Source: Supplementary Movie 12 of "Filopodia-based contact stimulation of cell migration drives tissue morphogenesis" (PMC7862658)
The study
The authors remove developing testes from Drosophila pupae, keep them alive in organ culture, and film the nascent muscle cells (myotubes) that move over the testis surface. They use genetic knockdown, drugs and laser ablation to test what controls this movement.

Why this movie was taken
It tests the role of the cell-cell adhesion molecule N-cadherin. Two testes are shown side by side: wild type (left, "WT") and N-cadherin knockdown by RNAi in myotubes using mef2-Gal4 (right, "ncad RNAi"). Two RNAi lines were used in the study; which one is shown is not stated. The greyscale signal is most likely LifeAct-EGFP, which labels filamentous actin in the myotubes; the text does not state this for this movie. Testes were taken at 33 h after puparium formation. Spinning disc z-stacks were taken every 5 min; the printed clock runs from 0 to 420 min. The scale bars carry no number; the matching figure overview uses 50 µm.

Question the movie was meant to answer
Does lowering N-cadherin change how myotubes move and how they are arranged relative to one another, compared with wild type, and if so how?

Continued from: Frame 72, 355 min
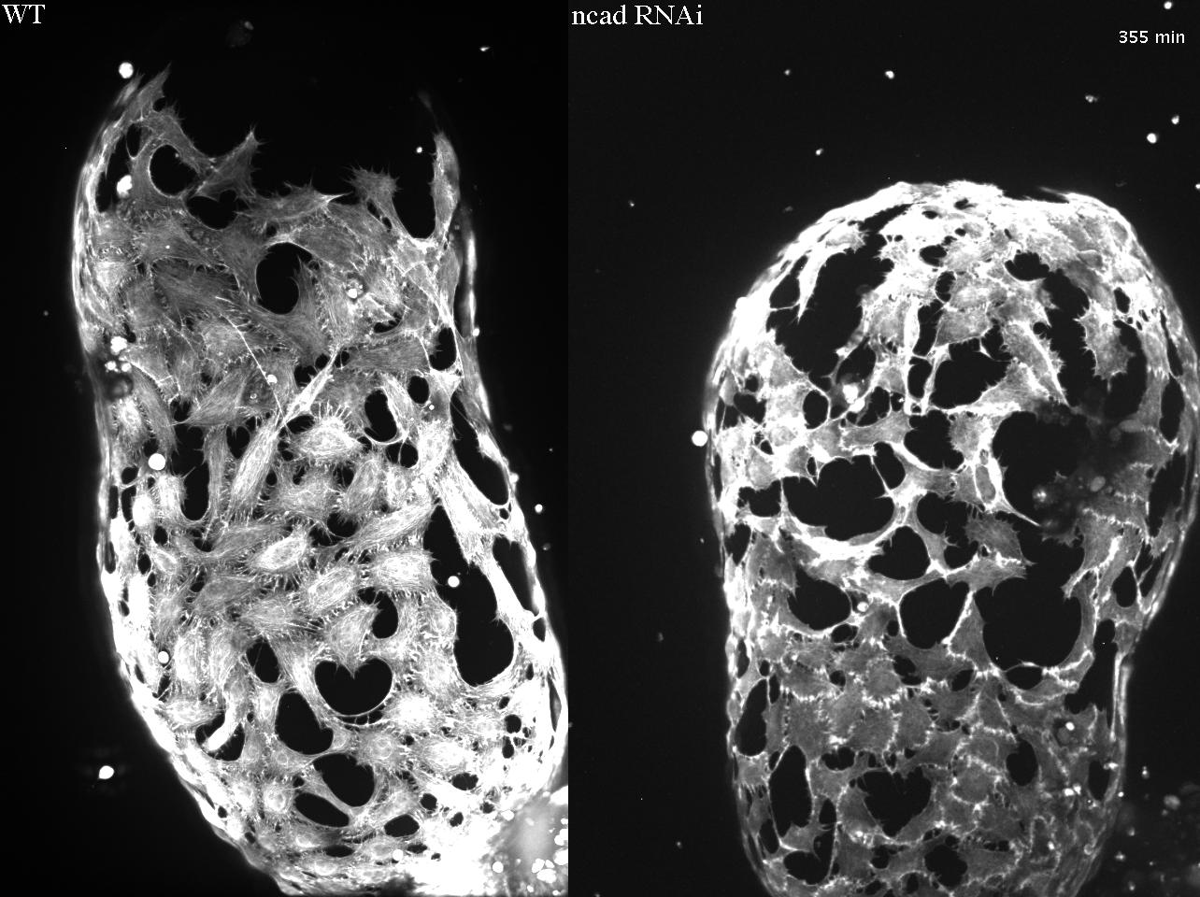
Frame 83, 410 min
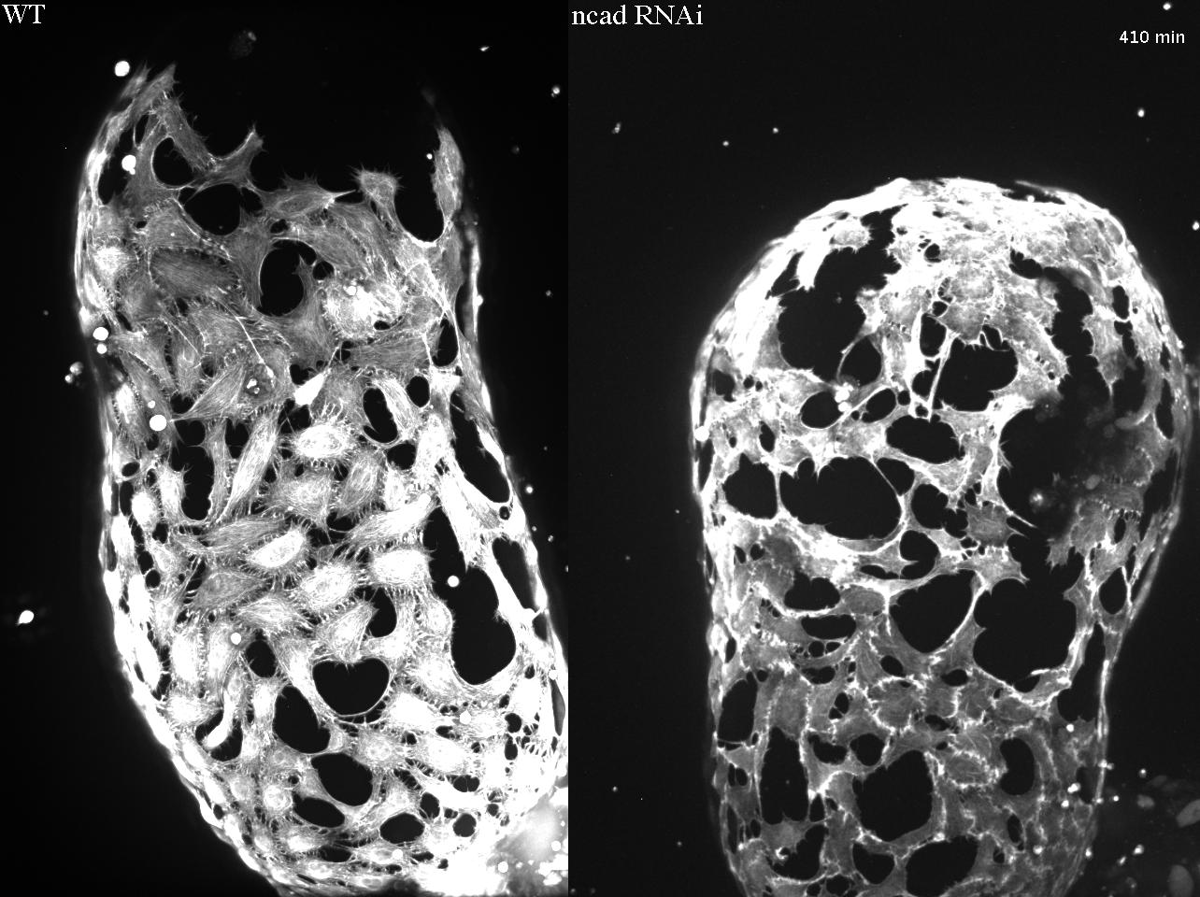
Knockdown myotubes keep thinning into a network of cell arms, and the base is now opening fastest. Gaps near the base grow from nearly a fifth to about 30% of the local area, the patch that had looked compact reopens as small gaps multiply, and one hole widens into a smooth oval, so that clustering did not last. Nearer the tip, cells gather into a crowded cluster while a trailing arm thins to a narrow, actin-rich rod, probably stretched between pulling neighbours. The slit in the cell beside the bare flank closes, leaving a broad body with a concave edge, and cells spread across part of another gap, so crawling still repairs coverage locally.

Wild-type myotubes become more compact too, with filopodia-fringed spaces between them. A long bridging cell in the mid-sheet lets go at its basal end at about 395–410 min and shortens into a small, dense spindle. A gap behind the nearly stalled front enlarges, yet overall gap coverage of the wild-type sheet hardly changes. Dense contacts keep most neighbours linked. The comparison suggests that N-cadherin helps maintain even cohesion but is not required for protrusion or movement; one testis per genotype and organ shift leave its effect on speed unresolved.

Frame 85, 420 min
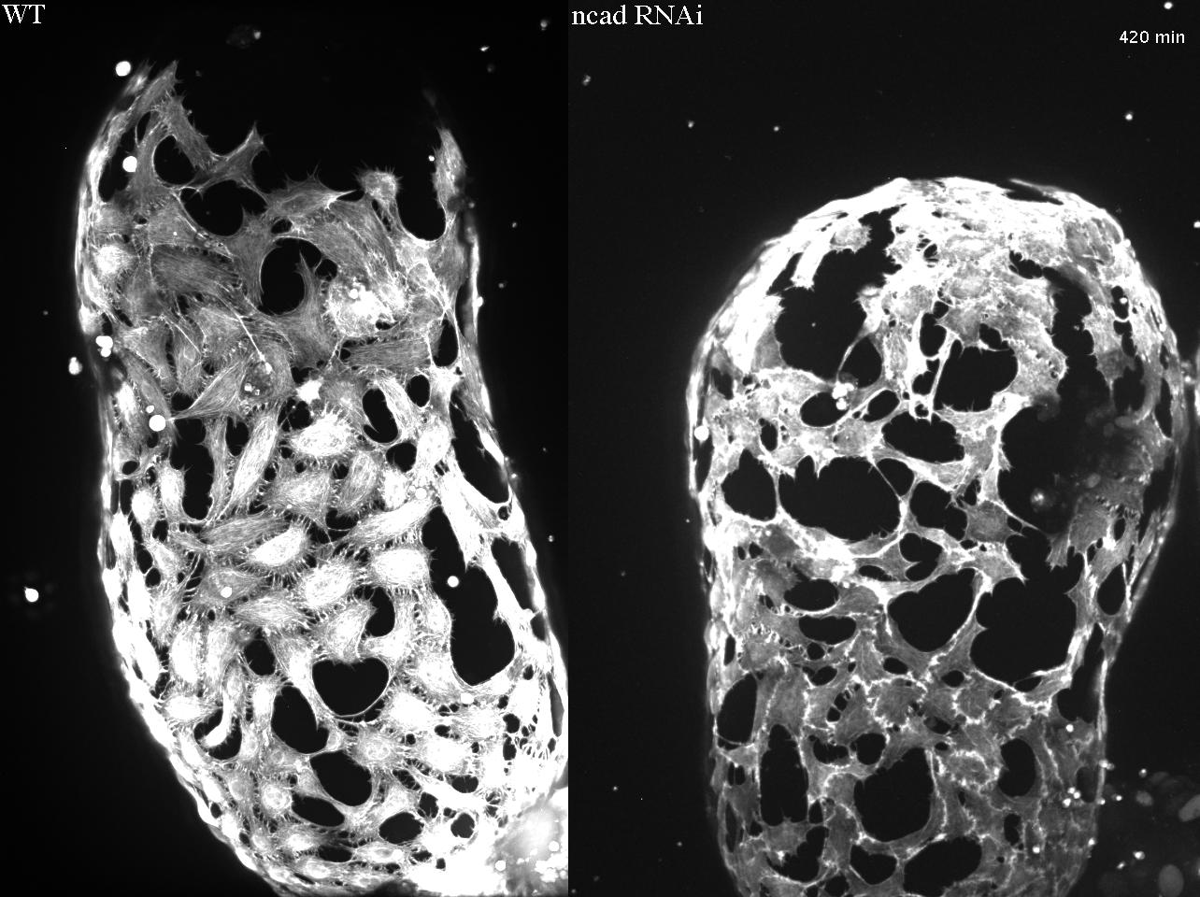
Neither population changes its overall arrangement in these last ten minutes, but local contraction and contact remodelling continue. In the knockdown, small gaps among mid-organ cells widen slightly, including one beside the large hole, while the thin arms and the actin-rich rod near the tip stay attached. These narrow links therefore last for at least several minutes, so reduced N-cadherin still leaves load-bearing contacts, probably through residual protein or other adhesion molecules.

In the wild type, the cell that let go of its basal contact shrinks from a dense spindle into a compact, star-like body. It looks like the wild-type cells that condensed and then broke into blebs earlier in the movie, so early death is now as likely as simple recoil, but the movie ends before it fragments. The front stays stalled, and neighbours remain joined by dense filopodia.

The movie ends with a filopodia-linked but gapped wild-type sheet and a knockdown net of uneven clusters and strands. This supports a role for N-cadherin in keeping myotubes evenly connected while they move, although one testis each cannot establish it.

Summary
Nascent myotubes spread from the testis base toward its free tip by extending actin-rich protrusions, holding neighbours, and repeatedly making and breaking contacts. At 0 min, wild-type myotubes already form an interlocking sheet, while knockdown myotubes near the front are more separated. By 95 min both populations have moved. Wild-type leaders stay tied to followers, but knockdown cells grip, release and re-approach one another in loose files. Some knockdown cells round up and fragment by 150 min, and several wild-type cells do the same between 150 and 300 min, so probable death is not specific to the knockdown. By 260 min, knockdown cells occupy the visible curve of the tip in separate streams with a long cleft between them, crossed by one tether that snaps at about 295 min. Loosening spreads toward the knockdown base: gaps there cover about 1% of the local area at 150 min, 6% at 260 min and 30% at 410 min, and the cells end as a net of clusters and narrow arms. Gap coverage in the lower wild-type sheet stays near 17–19% after 55 min. The wild-type front gains about 40–65 µm in the first 150 min (partly organ tilt), then only about 15–35 µm in the next 270 min, and leaves the tip region bare. Its cells remain linked by dense filopodia, although mid-sheet cells become compact by 355–420 min. Probably crawling and contractility pull on the layer in both genotypes, and adhesion determines how evenly that load is shared.

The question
The movie answers this partly. It shows the arrangement difference clearly: knockdown myotubes are scattered at the front at 0 and 95 min, split into streams at 260 min, and form a strand-like net at 355 and 420 min, while wild-type cells keep many filopodial contacts around their gaps. A second pair of testes in the paper's Supplementary Movie 13 shows a similarly sparse knockdown front. In other work, N-cadherin knockdown in the same cells left holes in the adult muscle sheath (PMC5769643). Knockdown cells still protrude, crawl and reconnect, so normal N-cadherin levels are not needed for movement itself. N-cadherin probably keeps neighbours evenly connected. Speed and directionality remain unresolved because the organs shift and tilt. One testis per genotype here, unmeasured knockdown strength, possible stage differences, and cell death in both genotypes also limit the causal claim.

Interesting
First, smooth, actin-rich rims surround gaps in both genotypes, including a heart-shaped wild-type hole at 260–420 min. They could be contractile cables spanning several cells that persist with reduced N-cadherin. I am moderately confident; laser-cutting the rims and imaging myosin II would test this.

Second, basal knockdown cells meet along bright, jagged borders (260 and 355 min), whereas wild-type neighbours interlock through long filopodia. N-cadherin may influence contact type as well as strength. I have low to moderate confidence, since crowding or stage could explain it. Staining for N-cadherin, E-cadherin and catenins, with mosaic knockdown, would help.

Third, wild-type mid-sheet cells become compact and brighter late while their front slows, yet knockdown cells reach the visible tip. This could reflect muscle maturation, rising contractility, culture stress, or cohesion restraining leaders. Another testis without knockdown, with the same driver (Supplementary Movie 1), instead closes nearly all its gaps and aligns its cells over a similar time, while one with a different driver keeps large basal holes. Late compaction is therefore not a constant feature, and stress in this testis is a real possibility. My confidence in any one cause is low. Stage-matched fixed testes, reduced illumination and mild myosin inhibition could separate them, with cell tracking on the organ surface.

